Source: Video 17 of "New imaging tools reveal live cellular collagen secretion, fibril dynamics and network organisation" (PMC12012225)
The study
The authors tag the human type I collagen α2 chain with the bright fluorescent protein mNeonGreen (mNG-Col1α2) and use several kinds of microscopy to follow collagen inside cells, at release and in the matrix.

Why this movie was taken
It belongs to the long-term series on deposited collagen. Saos-2 human osteosarcoma cells, transfected with mNG-Col1α2, were grown on fibronectin-coated glass with ascorbic acid and imaged live, about 48 h after transfection, by spinning disk confocal (100x lens). There is one panel, a small cropped field, in inverted grey: darker means more mNG-Col1α2 signal. Unlabelled collagen and the cells themselves are not marked. Frames are 5 min apart (12 per hour), 50 frames, about 4 h. No clock or scale bar is visible in the frames seen.

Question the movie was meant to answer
How do labelled collagen fibrils change over time, and how do they behave in relation to one another?

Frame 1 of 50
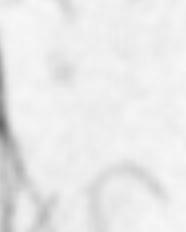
Osteoblast-like Saos-2 cells are building a type I collagen matrix on fibronectin. Known from other work: two α1 chains and one α2 chain fold into procollagen in the ER, where ascorbate keeps the prolyl hydroxylases active so that the triple helix is stable. The propeptides are removed around the time of secretion (how much of this happens inside the cell is debated, PMC8860094) and the trimers assemble into fibrils, while cells use integrins and fibronectin to help place the fibrils and to pull on them. Trimers carrying mNG-Col1α2 make part of this network visible, so the movie can test whether deposited fibrils grow, bend, slide, join or separate over about 4 h.

At the start, the matrix is already assembled but sparse and uneven. The strongest mNG-Col1α2 signal lies in a strand that splays into thinner, weaker branches, which suggests a bundle of several fibrils, although blur prevents counting them. A separate, fainter fibril bends into an arch and fades out at one end. Such a curve suggests a flexible fibril that is not held taut along its length, perhaps shaped by a cell I cannot see. The fade could be a true tip, a stretch poor in labelled chains, or a fibril leaving the focal plane. From the far edge, a short faint stub just enters the open area. A faint spot beyond it could be a small aggregate, a secretory carrier or an out-of-focus fibril.

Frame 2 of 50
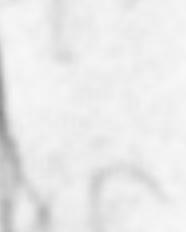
The deposited network keeps its layout over these 5 min, but its thinner fibrils are not rigidly held. The arched fibril persists with both limbs in place, while its crown flattens slightly and its shoulder bends more sharply. This is what a flexible fibril would do if anchored at some points and slack between them, nudged by thermal motion or by an unseen cell, though one interval cannot tell these apart.

In the open area, the stub at the far edge is now a longer, faint mNG-Col1α2 strand, which runs toward a weak spot that lies nearer to it than the spot in the first frame. If it is the same spot, it may be the end or a bend of a fibril rather than the separate aggregate or carrier I suggested earlier. The strand may be growing at its tip as labelled trimers add to it, or it may have tilted into the focal plane; its signal is too weak, over one interval, to choose.

The splayed bundle stays together; the weaker signal at its densest stretch and the loss of a faint side branch could be small fibril shifts or focus, so I would not call this disassembly.

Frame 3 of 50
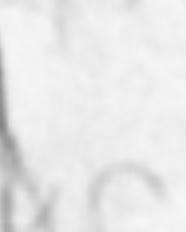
The fibrils keep flexing around a fixed layout, and the matrix shows no net gain or loss. The arched fibril has rounded out again: its flattened crown and sharp shoulder have relaxed into a smooth curve, while its fading end turns down more steeply and carries more mNG-Col1α2 signal. A bend that reverses within 5 min fits an elastic fibril held at some points and fluctuating between them better than steady pulling by a cell, though a brief tug remains possible. The stronger signal near the end probably means that stretch tilted into focus, since added collagen would not explain the change in shape.

A faint side branch is again visible where the splayed bundle forks, which supports movement or focus, rather than disassembly, as the reason it faded earlier. In the open area, the faint strand persists but the spot at its end has gone, so whether that spot was a fibril end or a separate aggregate or carrier stays unresolved.

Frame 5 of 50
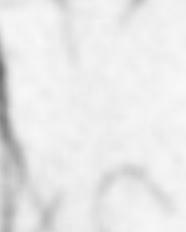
A second labelled fibril enters the open area while the older matrix shifts a little as a whole. Over these 10 min the splayed bundle, its forked branch, the faint strand and the arch all move a short way together, away from the bundle's side of the field. A shared shift fits stage drift, or a cell outside the crop dragging connected matrix; without a fixed marker I cannot separate them.

Opposite the faint strand, the new mNG-Col1α2 strand reaches in from the far edge, where only a trace was visible before. It advances farther than its neighbours shift and fades toward its leading end. The first faint strand also reaches farther in than the shift explains. This is what fibrils growing at their tips would do, as labelled trimers add to a tapered end; sliding or tilting into view remains possible after so short a time.

The arch also changes shape, which drift cannot explain. Its crown first broadens, then narrows toward a peak, while its fading limb straightens and reaches farther outward, which could be swinging, slight tension or added length. The fibrils show no clear joining or separation.

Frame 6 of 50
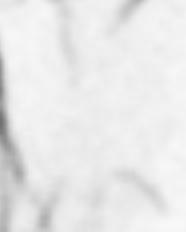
The two strands reaching into the open area keep lengthening: the first extends clearly along its own line, while the second advances less and gains mNG-Col1α2 along its visible length. Gain behind the tip does not argue against growth. Known from other work: fibrils seeded in purified collagen extend tapered tips and also thicken along their length as molecules add (PMC2887488). Tip growth with thickening behind it is therefore a good reading, though sliding or tilting into view could still contribute. The strands do not meet, and the splayed bundle and its fork hold their arrangement while the sideways part of the shared shift reverses, which is more like an unsteady field than a steady pull.

The arched fibril loses its visible continuity: its near limb fades to a diffuse patch, while the crown and far limb persist as a single curved segment. The near limb has probably tilted out of the thin optical section, because mNG-Col1α2 signal lingers where it stood and the far limb does not spring away as a cut, taut fibril might. A break in a slack fibril would look similar, so later frames must decide. The far limb bows again instead of straightening further, which weakens my earlier suggestion of tension.

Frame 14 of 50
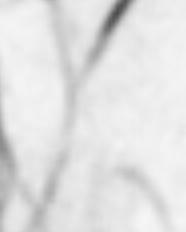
Three fibrils grow toward one another and meet over these 40 min. The second strand extends steadily inward behind a tapered, weakly labelled end and reaches the first strand within the last 10 min. The first strand lengthens early and then holds its reach, so the second closes the gap. From the opposite side, the branch at the bundle's fork lengthens toward them, and by now a faint stretch of mNG-Col1α2 bridges the space, forming a Y-shaped path.

Once the common shift of the field is allowed for, the second strand's leading end travels almost one arch width, while the arch and bundle stay put and each point behind the tip strengthens gradually. The older matrix does not brighten to match. This fits labelled trimers adding at the tip and along the shaft better than a change of focus. Sliding of a fibril whose label fades toward its end is not fully excluded, and lasting contact is still to be tested.

The arch's near limb returned and then faded again, so its earlier loss was not a break. Its far limb lengthens near the end, now reaching almost to the edge of the crop. Spots appeared briefly, some over fibrils, but left no lasting deposit; they are probably mobile aggregates or carriers.

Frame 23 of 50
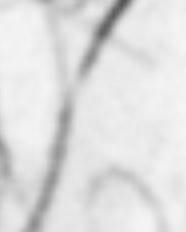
The connection holds for another 45 min, and its stem becomes a strong strand as more mNG-Col1α2 is added. Much of the stem's gain comes in the first 20 min: the half nearest the bundle strengthens first and the part next to the junction only a little later. That order fits the bundle's branch continuing to grow inward while thickening. The stem's bend also eases to about half, so the path is straightening, perhaps under tension from unseen cells. The arch changes little in strength, so better focus alone does not explain the stem.

The outer part of the second strand reaches a plateau within about 20 min, while its inner part strengthens more slowly. It lines up with the stem, but a pale gap still separates the two richly labelled stretches at the junction. They could be two fibril ends lying close together, or one path with a poorly labelled stretch.

A thin fibril reaches the second strand from the first strand's side early in this interval, and in the last 10 to 15 min a thin strand emerges beyond it and persists. This order suggests a fibril growing across the second strand rather than a branch. The arch regains its near limb, again supporting focus over breakage.

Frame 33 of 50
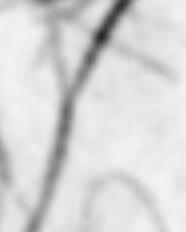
The second strand and the stem become one continuous path of mNG-Col1α2 over these 50 min. The gap fills from the second strand's side toward the stem: it narrows in the first 25 min, is filled by about 35 min and stays filled despite small shifts of the field. This looks like the second strand's fibril resuming its inward growth and reaching the stem. By the end the stem next to the junction is strengthening too, while its outer part is not, as expected if that growth carries on along the stem. Lateral joining of two fibrils, too fine to resolve, would look similar.

The fainter first strand still meets this path. The bend at the junction eases and then returns to about what it was, so it gives no clear sign of rising tension.

The thin strand beyond the second strand lengthens early, then largely holds its reach. Faint signal continues on both sides of the second strand and the crossing point is especially strong, supporting two crossing fibrils; whether they are bonded is unknown. A thin side branch also appears beside the first strand. The arch keeps both limbs without joining the network, so the consolidation is local.

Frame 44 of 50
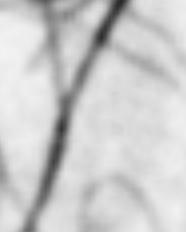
A wave of added mNG-Col1α2 moves outward along the stem over these 55 min, away from the junction. The inner stem is already strong at the start, the middle strengthens next, and the outer part only toward the end. The wave continues in the second strand's original direction at about the speed that strand first advanced, while the crossing point stays in place. This fits the second strand's fibril growing on alongside the stem better than a whole fibril sliding past the junction, because sliding should carry its landmarks along. Thickening of the stem itself could contribute, and the densest patches vary from frame to frame.

The second strand's outer part holds its level, while the stretch next to the junction pales late as the fork there opens slightly. The bend at the junction eases somewhat by the end while contact holds.

A node on the first strand, where the thin side branch meets it, strengthens within about 10 min and persists. A new thin strand appears farther out beside the second strand, roughly parallel to the earlier crossing strand, and lengthens gradually into a curve, so it too is probably growing. A spot appears briefly at the arch's far limb and vanishes within 5 min, consistent with a mobile aggregate or carrier; the arch itself persists unjoined.

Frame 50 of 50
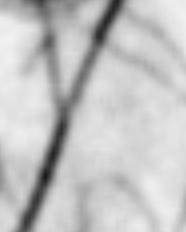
The network ends still connected, its stem now richly labelled along almost its whole visible length, but its junction remains mobile. The wave of added mNG-Col1α2 reaches the stem's outer end, completing the spread that began near the junction. This fits continued growth of the second strand's fibril along the stem, with lateral joining or thickening of the stem still possible.

Meanwhile the fork where the first and second strands meet moves outward along the stem, mostly in the first 15 min, while the crossing point barely moves. The two strands may be peeling apart slightly or sliding past each other while the rest of the stem holds together. By the end the second strand meets the stem slightly off-line, which favours side-by-side contact over end-to-end joining. The path's bend also eases further, so it may be under tension, though nothing here reports force.

Two spots beside the stem vanish within 5 min, like earlier mobile aggregates or carriers. The arch stays unjoined. Over 4 h the clearest change is that labelled fibrils extend into open space, meet and gain collagen along a shared path; whether they fuse or only lie together stays unresolved.

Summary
Osteoblast-like Saos-2 cells secrete type I collagen, which assembles into fibrils that cells can place and pull on (known from other work). Here mNG-Col1α2 shows labelled fibrils that most likely grow, meet and go on gaining collagen along a shared path.

For the first 25 min, a splayed bundle and an arched fibril flex, while two strands lengthen into the open area. The second strand advances steadily behind a tapered end and by 60 to 65 min meets the first, forming a Y whose stem comes from the bundle's fork. The stem strengthens along its length by about 85 min, as the second strand's outer part reaches a plateau. A pale gap at the junction fills by about 145 min. From then until about 225 min, a wave of added signal moves outward along the stem, at about the speed of the second strand's first advance. The arch never joins, though its far limb lengthens. Older matrix does not brighten comparably, and landmarks stay nearly in place, so growth explains this better than focus or wholesale sliding. Unseen cells may guide it.

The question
Largely answered for growth and meeting, not for bonding. Labelled fibrils extend from opposite sides (frames 5 to 13), meet (frame 14), form a continuous path (frames 30 to 33) and gain signal progressively beyond the meeting point (frames 33 to 50). This suggests that one fibril continues along the other. Thin fibrils also cross the second strand and extend beyond it, while the arch stays separate, so nearby fibrils do not all associate. The movie cannot distinguish fusion from close overlap, or a fibril growing along the stem from thickening of the stem itself. Sliding is not fully excluded, and background haze rises by the end.

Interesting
1. The late gain spreads along the stem as a front, in the second strand's original direction, rather than everywhere at once. The older fibril may act as a track, or a moving cell may deposit collagen along it. Confidence is high for the front, moderate for growth along a track. Two-colour pulse labelling of collagen, photobleached marks and a membrane marker would separate these.

2. The fork moves outward along the stem late (frames 40 to 50) while the crossing point and arch stay almost in place. The strands may be unzipping even as the stem strengthens. Confidence is moderate for the movement, low for unzipping. Z-stacks and electron microscopy of the fork would test it. The regular side-to-side swing in the kymograph, about every 25 min, is different: the arch and the network make it together, so it is probably the stage or the sample moving rather than recoil of one fibril.

3. Dense nodes of mNG-Col1α2 form where fibrils appear to cross: on the second strand at the thin crossing fibril, and on the first strand, where a side branch appears by frame 29 and the node strengthens by frame 35 and persists. Overlap of two labelled fibrils adds signal, but continued gain could mean collagen is deposited there or that a cell adheres there. The gain is clear, its cause is not. Adhesion markers, integrin blockade and correlative electron microscopy could identify it.

